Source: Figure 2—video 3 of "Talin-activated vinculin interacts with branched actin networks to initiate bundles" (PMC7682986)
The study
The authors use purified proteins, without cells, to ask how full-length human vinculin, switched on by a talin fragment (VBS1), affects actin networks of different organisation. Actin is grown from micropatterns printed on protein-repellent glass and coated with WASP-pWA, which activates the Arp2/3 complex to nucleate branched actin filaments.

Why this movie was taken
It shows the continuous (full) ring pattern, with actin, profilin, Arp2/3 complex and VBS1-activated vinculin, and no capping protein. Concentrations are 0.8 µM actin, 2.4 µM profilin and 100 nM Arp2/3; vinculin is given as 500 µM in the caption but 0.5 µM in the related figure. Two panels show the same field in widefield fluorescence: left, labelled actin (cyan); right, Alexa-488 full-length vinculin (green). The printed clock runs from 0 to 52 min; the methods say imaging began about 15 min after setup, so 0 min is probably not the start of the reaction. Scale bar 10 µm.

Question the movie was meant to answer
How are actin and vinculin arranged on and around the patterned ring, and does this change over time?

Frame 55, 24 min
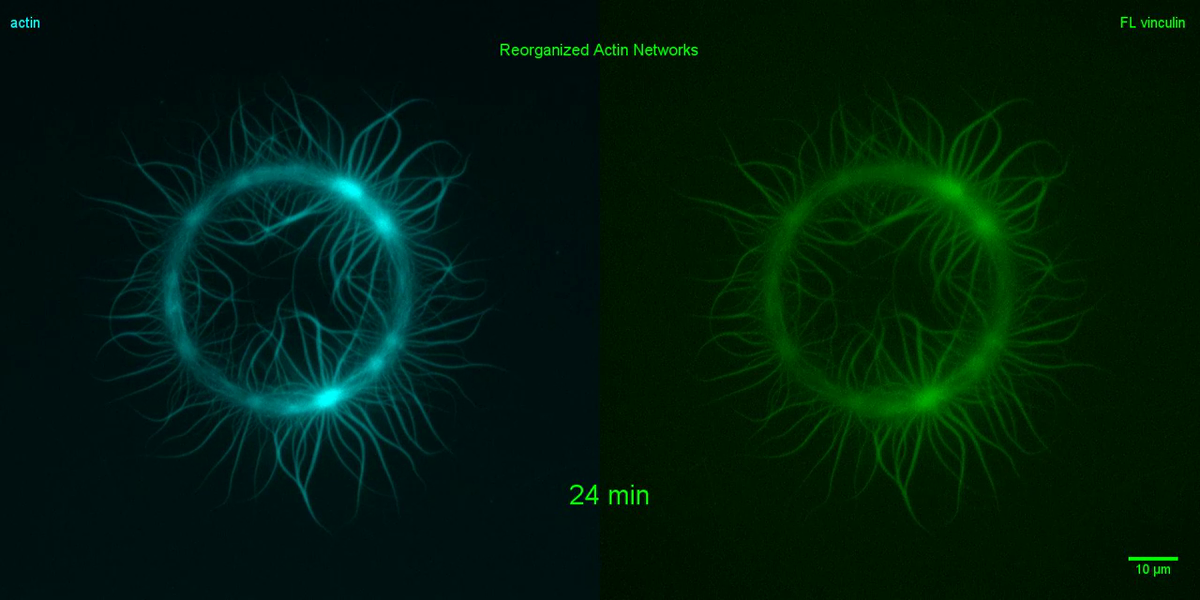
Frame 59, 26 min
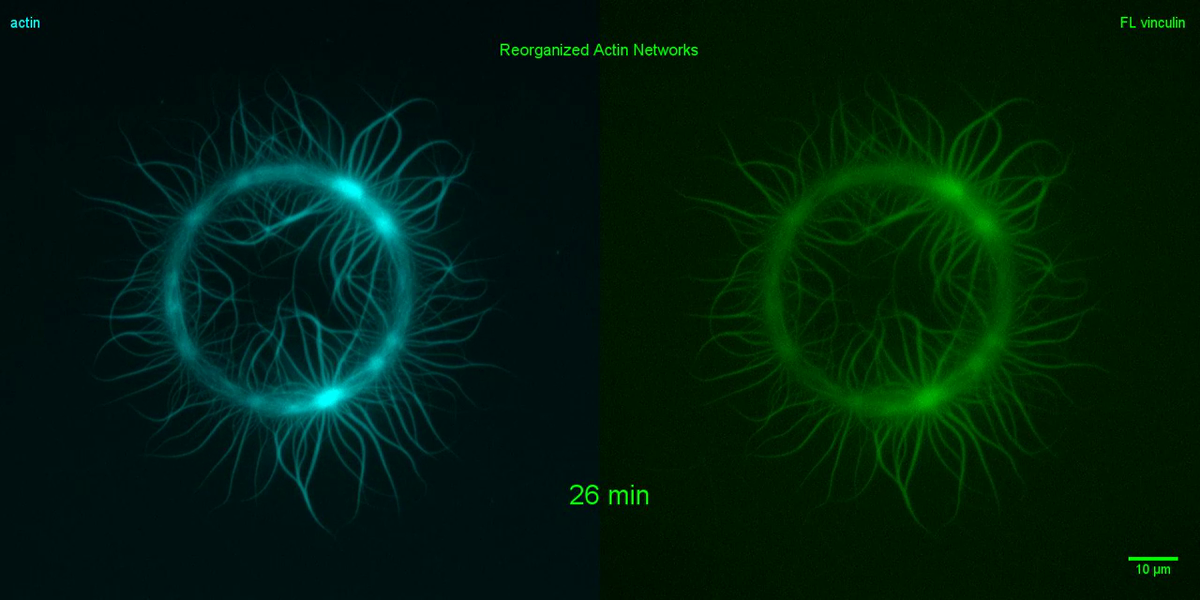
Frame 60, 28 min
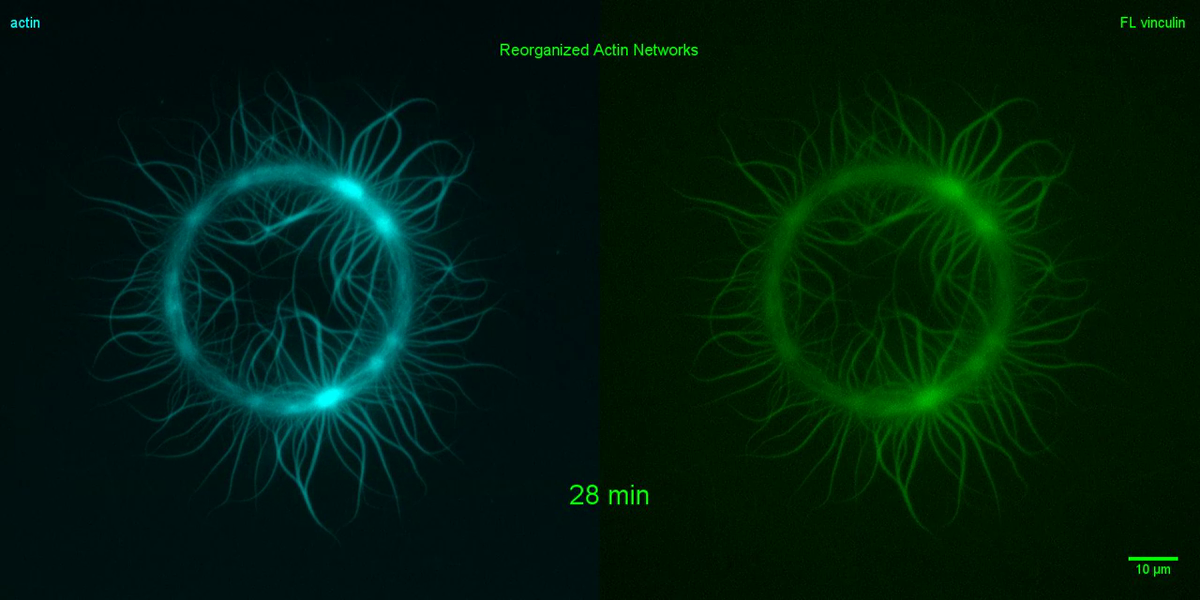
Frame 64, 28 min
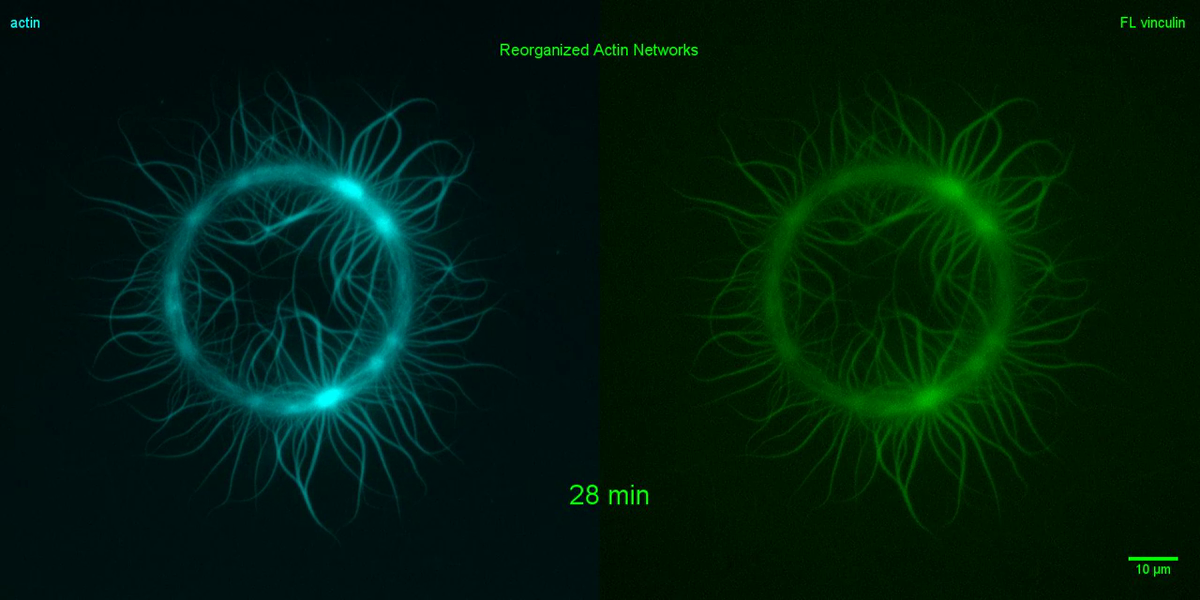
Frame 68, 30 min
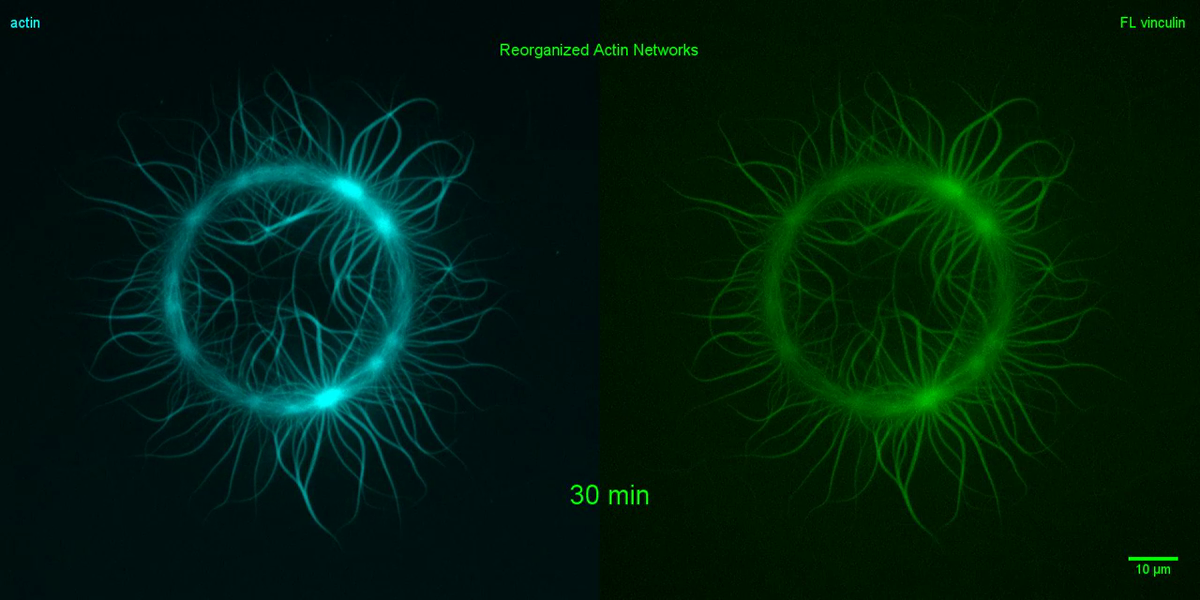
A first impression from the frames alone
A thin bridge across the ring thickens along its own path after contact. Frames: the bridge is barely visible at about 20-24 min, then becomes a clear, bright line by 34-52 min with almost the same course and bends. Inference: later filaments may follow the existing bridge as a track, held to its side by vinculin, so early random contacts become the main cables of the web. The notes report the contact and its stable shape, but not this selective in-place maturation. Global brightening of actin and a small focus change near 30 min could account for part of it.

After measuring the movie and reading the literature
Actin bridge across ring thickens in place
In one movie, a faint actin strand joining opposite sides of a ring of actin and vinculin became about twice as bright as typical outer strands of the same age without changing its course, an amount that adding two opposing strands would give; a second movie has one similar bridge, but a third joining strand stayed faint.

Not tested: no movie follows late-added actin on this bridge, and neither filament polarity nor all joined against all unjoined rays was measured. The cause is therefore inferred.

Actin grown from a WASP-coated ring with activated vinculin sends bundled rays inward and outward. The first reader noticed a faint line joining a ray from the upper right to the hooked ray opposite, later a bright cable on the same course. That is really there. The file has 27 distinct images. A faint continuous line exists by 16-18 min and stays within 2 px of its final path while actin rises from 8.7 at 20 min to 106 at 52 min, unsaturated. Its fitted width grows from 2.5 to 3.9 px.

Is it selective? Outer ridges that appeared at the same time end at a median of 48 against 109, with 1 of 57 angular bins at or above the bridge. Global brightening is not enough. But several measurements limit the claim. Interior segments of equal age reach 108 at their 90th percentile. Interior neighbours judged unbridged rose 2.5-3.3x and one ended at 83. A nearby strand that also joins two rays ended at only 36. Counting the bridge in Figure 2-video 2 (55 against 29), 2 of 3 measured joining strands thickened above outer rays. The no-vinculin ring shows haze and no resolved bridge by eye.

The simplest reading is addition: two rays meet, vinculin holds them, and both keep lengthening through the overlap. Two randomly drawn outer values sum to a median of 100, and 43% of sums reach 106; the second bridge also lies within its two-ray range. That range is wide, so this is a weak test. Both ends brighten before the middle, but tips growing in before contact would give the same lag; later the middle rises together, so the direction of supply is unknown. Merging of neighbouring rays may contribute, since two legs join the lower part.

All Figure 2 items were opened. One supplement appears to show this ring at two times, with plots of the circumference only. Figure 4 supplement 2 and its movie already show second-colour actin growing along pre-formed vinculin bundles and a mobile filament captured. Facing patterned filaments growing past each other and stepwise bundle thickening are also published.

Verdict: the brightening in place is real; selectivity holds against outer rays, not against the whole interior; the cause is untested and probably ordinary.

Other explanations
(a) Preferential capture of late filaments along the old track, beyond two-ray supply (about 0.15). For: the paper shows new actin caught by vinculin bundles. Against: no excess over two-ray sums is needed. (b) Sideways merging of neighbouring rays or legs (about 0.15 as the main cause). For: two legs join at y~288 and the bridge is brighter below than above (119 against 85). Against: the course moves 2 px at most, though merging within the optical blur would not show. (c) Local geometry, where rays converge on the ring interior or start from bright foci (about 0.07): the age-matched 90th percentile is 108 inside against 85 outside. (d) Global brightening, focus or display as the whole cause (under 0.05): background slightly falls and matched outer rays gain far less. (e) New branches nucleated on the bridge: not testable here; the paper reports branches starting on vinculin bundles.

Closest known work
Nearest: PMC7682986 (source, opened): later-colour actin joins existing vinculin bundles; opposed filaments bundle with mixed polarity. Left as new: only the measured in-place brightening of cross-ring bridges (2 of 3 joining strands) against age-matched rays. PMC4446331 (opened in passages): filaments from facing patterns grow past each other into antiparallel structures; differs: no vinculin, and no bridge time course in the passages read. PMC2538570 (opened in passages): bundles from Arp2/3-fascin stars thicken stepwise as they lengthen; differs: fascin, bundles from one aster. PMC9479110 (abstract opening only, not opened): relation of elongation to fascin bundling.

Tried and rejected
Brightness matching exaggerated selectivity by mixing old shafts with new tips; replaced by age matching. A balance of bridge gain (+89 from frame 55) against the stem and legs was dropped because feeds and bridge share filaments and local backgrounds differ. The lag in the middle was first taken as proof of supply from both ends; narrowed, because tips arriving before contact give the same lag. The bridge's vinculin/actin ratio falls from 0.62 (24-26 min) to 0.40; the paper's Fig. 2D already shows lower ratios at higher actin density.

